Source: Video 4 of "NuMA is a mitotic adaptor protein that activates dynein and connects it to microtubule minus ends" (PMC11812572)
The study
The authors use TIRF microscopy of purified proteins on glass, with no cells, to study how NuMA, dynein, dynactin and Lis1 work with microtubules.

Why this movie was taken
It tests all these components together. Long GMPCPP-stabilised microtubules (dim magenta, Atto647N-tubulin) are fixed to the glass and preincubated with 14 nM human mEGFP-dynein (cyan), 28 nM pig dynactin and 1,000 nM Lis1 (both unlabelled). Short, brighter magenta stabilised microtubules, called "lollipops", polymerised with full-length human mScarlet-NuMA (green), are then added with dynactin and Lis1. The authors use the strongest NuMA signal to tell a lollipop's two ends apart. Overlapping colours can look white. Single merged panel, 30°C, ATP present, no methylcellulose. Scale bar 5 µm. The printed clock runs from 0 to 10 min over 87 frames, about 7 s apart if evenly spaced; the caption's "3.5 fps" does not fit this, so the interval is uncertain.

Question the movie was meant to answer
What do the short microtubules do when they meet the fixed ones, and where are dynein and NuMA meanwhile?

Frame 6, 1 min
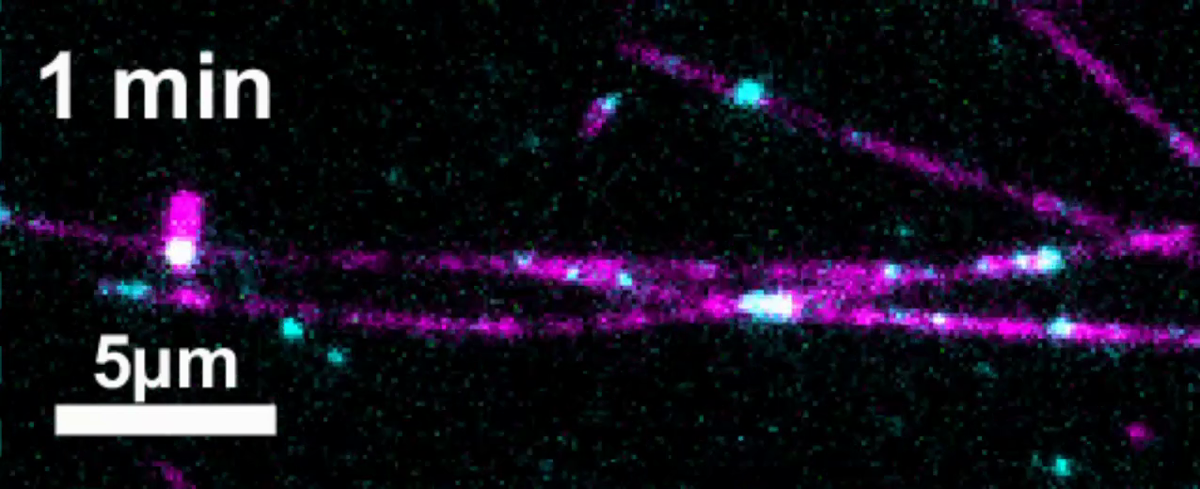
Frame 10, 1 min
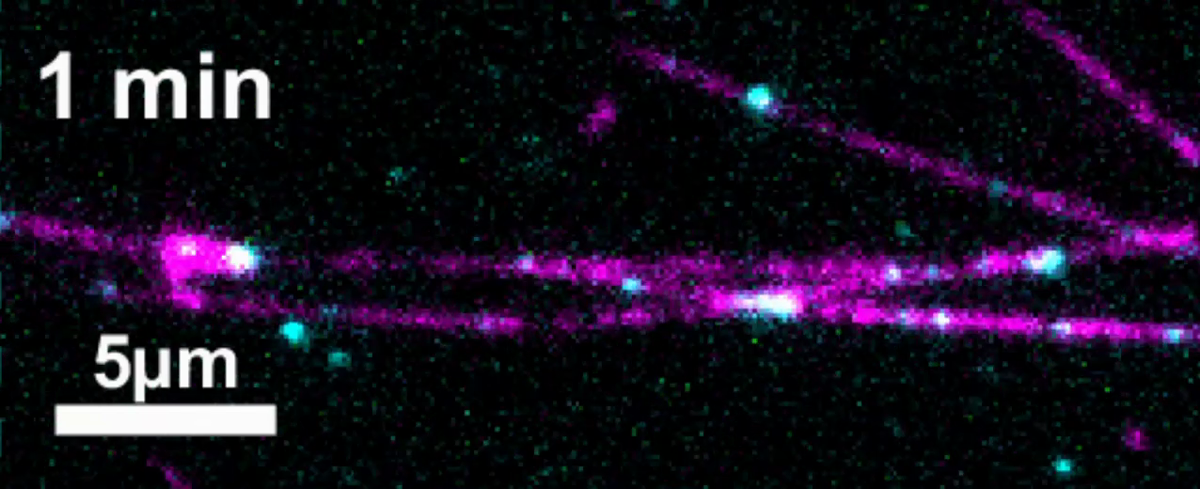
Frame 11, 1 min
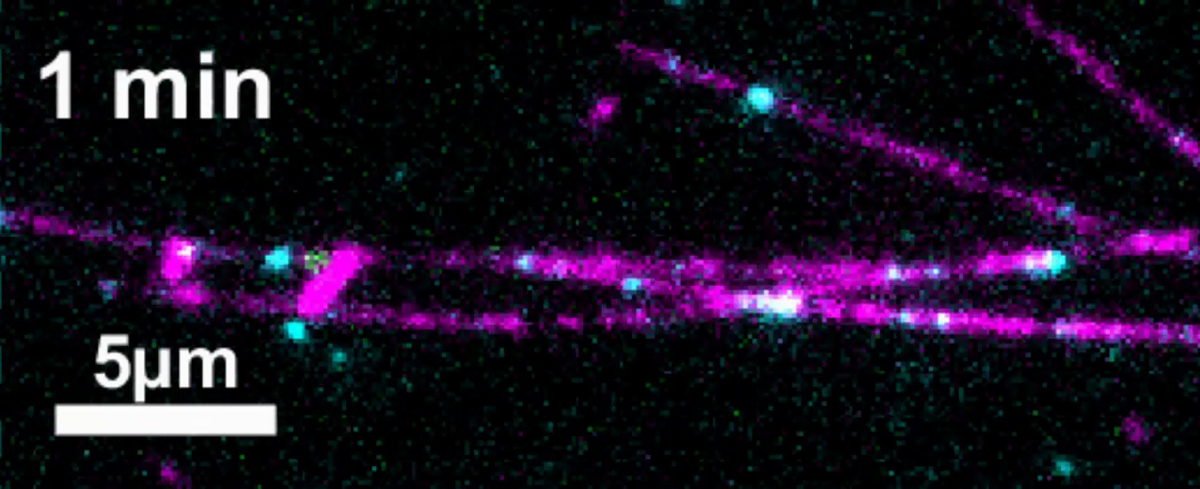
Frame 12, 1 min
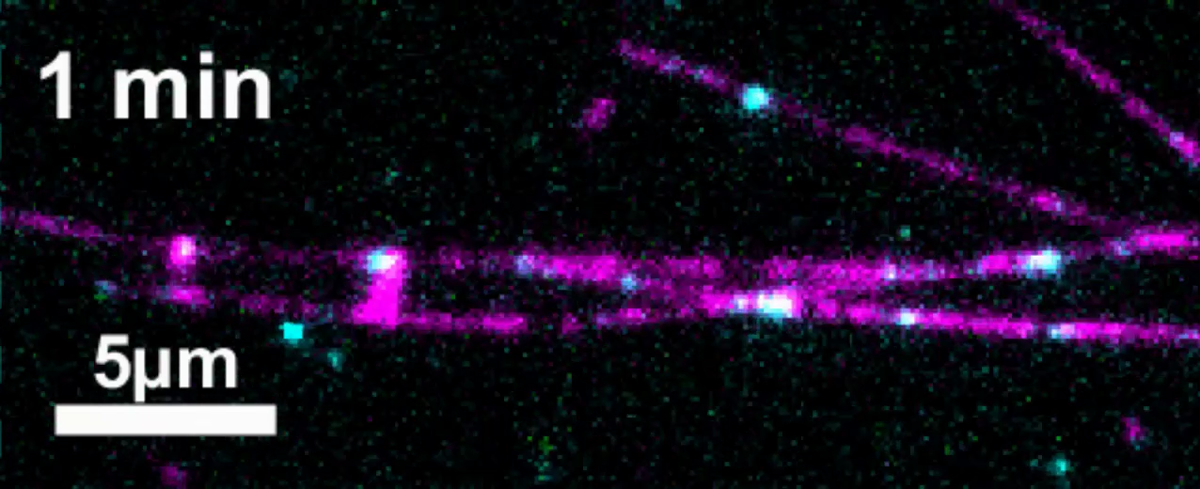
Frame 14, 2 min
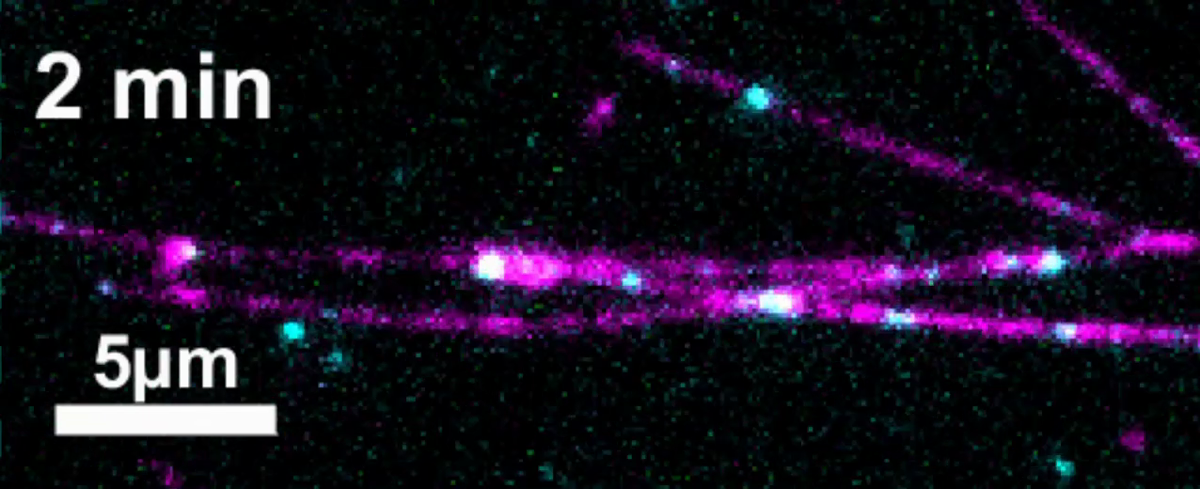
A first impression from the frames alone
A sudden jump within one colour cycle, possibly faster than steady dynein walking. Seen: in frame 11 dynein is a compact spot, NuMA is dim and diffuse further along, and the nearest tubulin end is sharp and further still, about 1.5-1.7 µm from dynein. By frame 12 the three overlap only about 0.5 µm beyond that tubulin end. In other running frames, such as frame 13, the colour offset is small although the step is over 1 µm. Inference: if colours are exposed in sequence with the same delay every frame, most of the frame 10-12 advance happened during one short colour cycle. Compact dynein, smeared NuMA and sharp tubulin suggest a jump in mid-acquisition rather than a steady run. Release of a strained tether or a brief diffusive slide along the track could do this; so could a fast run if colour delays are seconds long. My notes averaged over 7 s and treated it as ordinary dynein speed.

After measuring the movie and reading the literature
Towed microtubule makes one brief 1.4-micrometre dash
Once in this movie, a short microtubule that dynein tows slowly along another one dashed forward by about 1.4 micrometres while the microscope switched colours; it beat its own usual pace, but whether it beat freely walking dynein cannot be told.

A short microtubule carrying NuMA at one end is being towed by dynein along a long fixed one. In frame 11 its dynein, NuMA and tubulin images come apart. This is real but single: 1 of 36 frames for this microtubule, 0 of 39 for a slower neighbour. Dynein sits at x=278 px, NuMA 0.85 µm ahead, the microtubule end 1.7-1.8 µm ahead. Position errors are 0.01-0.03 µm and static spots stay put. Allowing for the usual offset, the complex advanced about 1.4 µm between the dynein and tubulin exposures. On either side it moved at about 0.12-0.2 µm/s, so most of the excess falls inside one colour cycle. The order fits excitation by wavelength, which the paper does not state. NuMA is dimmer but not measurably smeared.

The key question, how fast, cannot be answered here. Methods give sequential imaging with typical 100 ms exposures but no delay between colours. My attempt to infer it from colour offset against towing speed failed: an apparent 1.3 s disappeared once the rod's tilt was allowed for. What remains is a bound. The printed '3.5 fps' appears to mean 3.5 seconds per frame, with every second frame kept; the clocks of Videos 1, 2 and 4 and the Figure 8C timestamps agree. The dash was therefore at least about 0.4 µm/s, faster than this microtubule's normal towing. Dynein with NuMA but no microtubule cargo walks at about 1.9 µm/s. Total delays of about 0.4-2.5 s would make this ordinary walking; shorter ones would require recoil or sliding. I favour brief unloaded walking, as the plainer account, at about 55%.

The cause is also untested, but one idea can be set aside. Figure 8C supplies the frame the movie skips, 3.5 s before frame 11, and the towed microtubule has by then left the second short one. That release was not the immediate trigger. The rod's free end then lies on the neighbouring fixed microtubule, and is still there in frame 11 after the NuMA end has moved past it. The rod may have swung over a temporary pivot; two snapshots of a freely swivelling rod cannot show this.

The authors plot the step as a gap in the Figure 8D kymograph without comment. They report 3-400 nm/s transport and suggest friction slows it, which a moment of lost friction would fit. The passages I read in the related NuMA-dynein preprint mention no dash. Exposure times from the raw file would settle the speed.

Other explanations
1. Recoil or slide faster than dynein can walk (about 25%). For: fits colour delays of 0.1-0.2 s, which are plausible with 100 ms exposures. Against: NuMA is not measurably smeared, although the error allows up to about 0.6 µm of blur. Not excluded.

2. Release from the second short microtubule as the immediate trigger (about 3%). Against: Figure 8C at 1:13 is the skipped frame between 10 and 11 (dynein at about 262-270 px, between 241 and 278). It already shows the first lollipop clear of the second, other end pointing forward.

3. Dynein left behind, NuMA and tubulin slide on, and a new dynein is picked up by frame 12 (about 12%). For: dynein is imaged once per cycle, so identity is not shown. Against: the old spot is gone by frame 12, a similarly bright spot is at the lollipop end, and motion resumes at the same speed.

4. Misregistration, splice or drift (under 2%). Against: static spots and tracks do not shift; the authors' Figure 8D kymograph has a gap at the same place.

5. Swivelling of the rod alone (about 3%). Against: NuMA, on the upper track, is itself 0.85 µm ahead of dynein.

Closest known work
Nearest: PMC11812572 (source, opened). Same event plotted in Figure 8D; slow towing, faster free motors and friction described. Left as new: only that most of one step, about 1.4 µm, happened within one colour cycle (1 event).

PMC11623564 (opened, passages read): dynein/dynactin/NuMA carries NuMA-capped microtubules to minus ends, forming asters. Same kind of transport; the passages found by 'jump' and 'velocity' report no burst.

PMC3762337 (opened, passages read): yeast dynein slides antiparallel microtubules, with pauses and reversals at overlaps (abstract). My search for jump, snap, recoil, pivot or buckling found no such event.

PMC5706958, PMC6037482, PMC10881172: search results only, not opened.

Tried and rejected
Colour-offset calibration of the delay: my raw fit suggested 1.3±0.6 s, but it vanished with rod tilt controlled and in flat rods; rejected. NuMA blur as a speedometer: within error. Separating NuMA from dynein in overlapping frames: display saturation prevents it. Literal 3.5 frames per second: contradicted by the clocks of Videos 1, 2 and 4. Release from the second lollipop: contradicted by the 1:13 frame.

